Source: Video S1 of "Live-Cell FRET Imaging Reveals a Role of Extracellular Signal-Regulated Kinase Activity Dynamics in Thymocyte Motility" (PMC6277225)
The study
The authors made knockin mice carrying EKAREV, a FRET biosensor for the kinase ERK, in the ROSA26 locus, and use live imaging to study ERK activity and cell motility in T cells and developing thymocytes.

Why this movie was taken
It is part of testing the sensor in T cells in a living mouse. The mouse is Lck-EKAREV-NLS (Lck-Cre; nuclear-targeted sensor expressed in T cells). The view is the T cell-rich paracortex of a lymph node, by two-photon microscopy. Anti-CD3ɛ antibody (50 µg), which engages the T cell receptor pathway, is injected intravenously at 0 min. Single panel, opening with a title card. Colour shows the FRET/CFP ratio, a readout of ERK activity, in intensity-modulated display: hue gives the ratio (by usual convention blue is low, red is high; no colour key is visible in the frames seen), brightness gives signal intensity. Time is printed in minutes; the last frame is 20 min. Scale bar 10 µm according to the video legend.

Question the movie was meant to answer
Does the FRET/CFP ratio in T cells change after the antibody injection, and if so, how, when and in which cells?

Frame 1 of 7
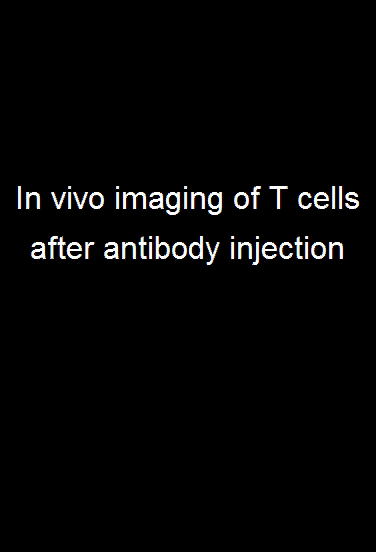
The system is the T cell zone of a living mouse lymph node, where naive T cells crawl along a stromal network and scan dendritic cells for antigen. Each T cell carries T cell receptors coupled to CD3 chains. From other work, receptor engagement lets Lck phosphorylate the CD3 and ζ chains, ZAP-70 docks, and the LAT scaffold recruits activators of Ras, which drives Raf, MEK and then ERK within minutes. Active ERK enters the nucleus and helps switch on activation genes. Here Lck-Cre turns on EKAREV in T cells, and the sensor's nuclear targeting means each nucleus reports the local balance of ERK and opposing phosphatases: phosphorylation folds the sensor and raises FRET/CFP.

The experiment bypasses antigen. Intravenous anti-CD3ɛ must leave the blood, reach the paracortex and cross-link CD3, so any delay will include delivery as well as signalling. If access is uneven, cells near vessels might respond first, and because T cell arrest commonly follows strong receptor signalling, motility could change too.

The frame is only a title card announcing imaging after antibody injection. No T cells are visible, so their resting ERK activity, its cell-to-cell variation and their movement remain unknown until the first tissue image.

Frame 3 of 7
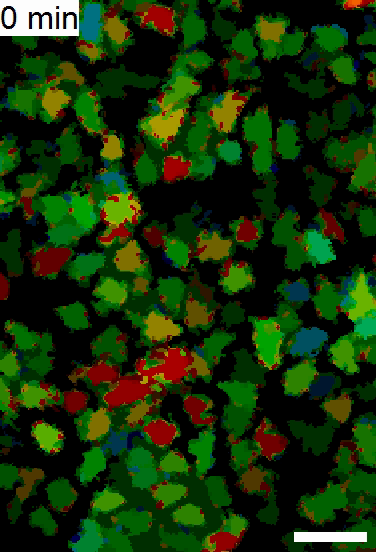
T cells in the paracortex enter the experiment with unequal ERK activity. At 0 min most nuclei report a low-to-middle FRET/CFP ratio, a minority are already high, and a few sit lowest, sometimes beside high neighbours. Antibody given at this moment can hardly have crossed into the tissue and signalled, so this spread is best read as the resting state.

Naive T cells are known to receive weak tonic signals from self-peptide-MHC and chemokines. The high cells have probably had recent input of this kind, while low cells lack it or have stronger phosphatase activity. Several high nuclei lie together, which could mean a shared unlabelled dendritic cell or stromal niche, or chance. The ratio is fairly even within each nucleus, as expected for a freely diffusing nuclear sensor; speckled rims probably reflect weak signal.

A response must therefore appear as a shift of the whole population, not just as some high cells. One time point cannot show motility.

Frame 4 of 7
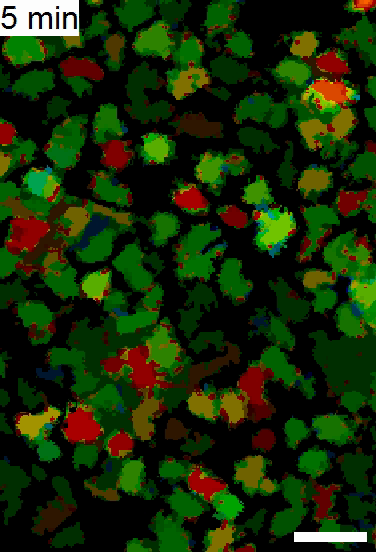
Five minutes after the injection, the T cells still look much as they did at rest: most nuclei report low-to-middle ERK activity, and the high minority is about the same size, roughly one nucleus in seven. The lowest-ratio cells seem somewhat fewer, but they are too few to count as a response, and T cells entering or leaving the imaged plane could account for it.

The T cells have rearranged so thoroughly that most nuclei cannot be matched across the interval, while a bright cell at one edge and another at a corner stay in place, and high-ratio cells again fill part of the site where they were grouped at 0 min. That argues against simple tissue drift and suggests that T cells kept crawling for at least part of this time; at the usual paracortical speed of over 10 µm/min (PMC4865483) they would pass many neighbours in 5 min. High cells therefore cannot be called newly activated.

In culture, mouse T cells given plate-bound anti-CD3 with anti-CD28 show phosphorylated ERK by 5 min and most at 10 min (PMC3251556). No rise at 5 min is therefore not surprising: antibody must still leave the blood, and the cascade itself may have only just begun.

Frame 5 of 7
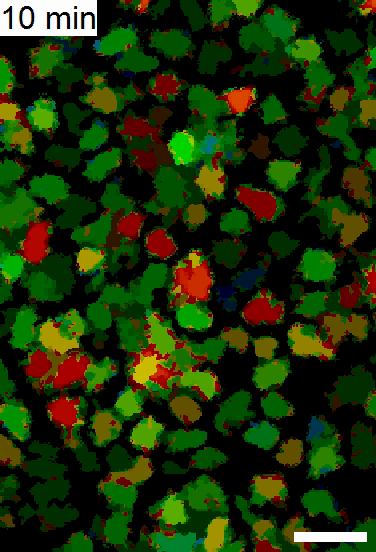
Ten minutes after the injection, ERK activity has still not risen across the T cell population. Most nuclei keep a low-to-middle FRET/CFP ratio, and the strongly high cells are about as numerous as before, still scattered among low neighbours. Intermediate-ratio nuclei look slightly more common. That could be the first weak ERK response, but the difference is small enough to come from T cells entering and leaving the plane.

Most nuclei again cannot be matched with those at 5 min, while the corner cell remains in place. The site that held high-ratio cells at 0 and 5 min now holds a tight mixed-ratio cluster, still partly high. T cells may be stopping there in turn at a shared partner, or one resident cell may stay there. Elsewhere most T cells have probably kept crawling, with no sign yet of the general arrest that strong receptor signalling often causes.

In culture, ERK phosphorylation after CD3/CD28 stimulation is near its peak by this time (PMC3251556), so the lack of a rise now suggests that too few CD3 complexes are engaged. Limited antibody delivery into the paracortex is the likeliest reason, though a signalling threshold not yet crossed would look the same.

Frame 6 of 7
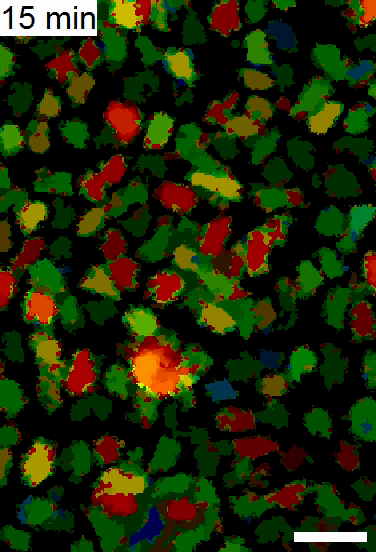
ERK activity is now rising in a subset of T cells: by 15 min, high-ratio nuclei are nearly twice as numerous as at 10 min, up from about 15% to 27% of the nuclei, while low-ratio nuclei become fewer. High cells are more common in most parts of the paracortex seen here, so turnover of cells in the plane is a less convincing explanation than before, although it still contributes. Enough antibody has probably arrived to engage CD3 and drive Ras–MEK–ERK signalling in these cells. About half the nuclei stay low and a few are very low, so the response is uneven. Receptor engagement or activation threshold probably differs between cells, and no vessel is marked to test delivery.

Few nuclei can be matched across the interval, so general arrest is still not evident, and newly high cells cannot be traced to their earlier state.

The site that has held high-ratio signal since 0 min now carries a much brighter high-ratio body, covering the area of three to four ordinary nuclei. Because the site was high before antibody could act, this body is weak evidence of a response. It could be T cells gathering at a shared partner, overlapping nuclei, or a resident phagocyte whose autofluorescence would make the ratio unreliable.

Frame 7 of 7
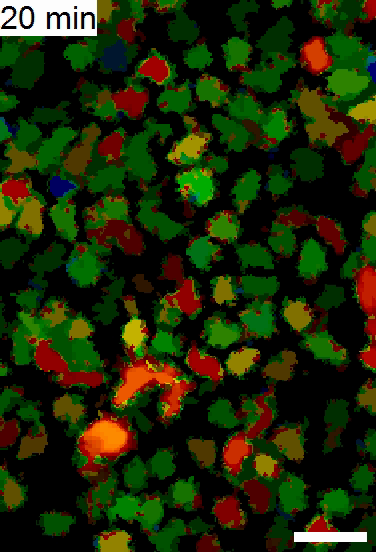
The ERK response holds at 20 min but does not spread through the T cell population: high-ratio nuclei are about as numerous as at 15 min, or slightly fewer, around a quarter of the total, and about half of all nuclei remain low. A persistent subset fits uneven CD3 engagement or different thresholds for Ras–MEK–ERK activation. A short ERK pulse, with some cells switching on as others decay, could give the same count.

No T cell can be shown to switch on. Beside the recurring bright site an intermediate-ratio nucleus lies close to where a low-to-middle one lay at 15 min, but the T cells are packed so densely that an unrelated nucleus often lands that near. General arrest is still not evident.

The recurring site now holds a bright, branched high-ratio structure, and a large, equally bright rounded body has appeared three to four nuclear widths away. The group may have changed shape and split, or the rounded body may have come from elsewhere. Branching and persistence suit a resident phagocyte or dendritic cell carrying T cell material or autofluorescence; deformed or overlapping T cells remain possible.

Overall, the share of high-ratio cells rose between 10 and 15 min, in scattered cells rather than uniformly; without a control injection, attributing this to the antibody remains an inference.

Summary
In a lymph node, T cells crawl through the paracortex and sense ligands through T cell receptors coupled to CD3. From other work, CD3 cross-linking acts through Lck, ZAP-70 and LAT to drive Ras–Raf–MEK–ERK, and active ERK enters the nucleus, where this sensor reports its balance with phosphatases. At 0 min most T cells had low-to-middle ERK activity, with a high minority of about one in eight that probably reflects tonic signalling. At 5 and 10 min the population had hardly changed. By 15 min high-ratio nuclei were nearly twice as common (about 15% to 27%) and scattered among low neighbours. At 20 min this subset was similar or slightly smaller. The delay probably combines antibody delivery into tissue with signalling time and threshold: in culture, ERK phosphorylation appears by 5 min and peaks near 10 min after CD3/CD28 stimulation (PMC3251556). Nuclei could not be matched between frames beyond chance, so many T cells probably kept moving and general arrest was not evident. One site held high-ratio signal at every time point, brightened strongly at 15 min and was branched at 20 min, when a separate bright rounded body lay nearby.

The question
Partly. The FRET/CFP ratio rises after injection, but mainly in a scattered subset of T cells rather than the whole population. Frames 3–5 (0–10 min) show little change, with high nuclei at about 13–15%; frame 6 (15 min) shows about 27%, and frame 7 (20 min) about 25%. High cells already exist at 0 min, so the evidence is a change in their number, counted from the displayed ratio among about 150 nuclei per frame. Five-minute sampling and cell movement prevent any cell being followed, so no single-cell activation is shown. Turnover in the plane could contribute, and with one field, no control injection and no longer baseline, the antibody as cause remains an inference.

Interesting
1. T cells differ in ERK activity at 0 min, and high nuclei sometimes cluster. This could reflect recent self-peptide-MHC or chemokine signals from shared partners. The spread is clear; its cause is uncertain. Test with labelled dendritic cells, MEK inhibition, MHC blockade and a phosphorylation-dead sensor.

2. One site carries high-ratio signal from 0 to 20 min while T cells around it are replaced. It could be a dendritic cell or stromal niche where passing T cells signal, or a resident phagocyte that is autofluorescent or holds labelled T cell remains; the late bright, branched form suits a resident cell. The persistence is clear; the identity is not, and the presence at 0 min argues against the antibody as its origin. Test with z-stacks at shorter intervals, sensor-negative mice and a macrophage or dendritic cell marker.

3. T cell positions keep changing as high-ratio cells become more common, so some ERK activation may occur without general arrest. My confidence is low, because tissue shift and cells leaving the plane also prevent matching. Test by tracking nuclei in three dimensions every 20–30 seconds, relating speed to ratio, with labelled antibody to measure CD3 engagement.

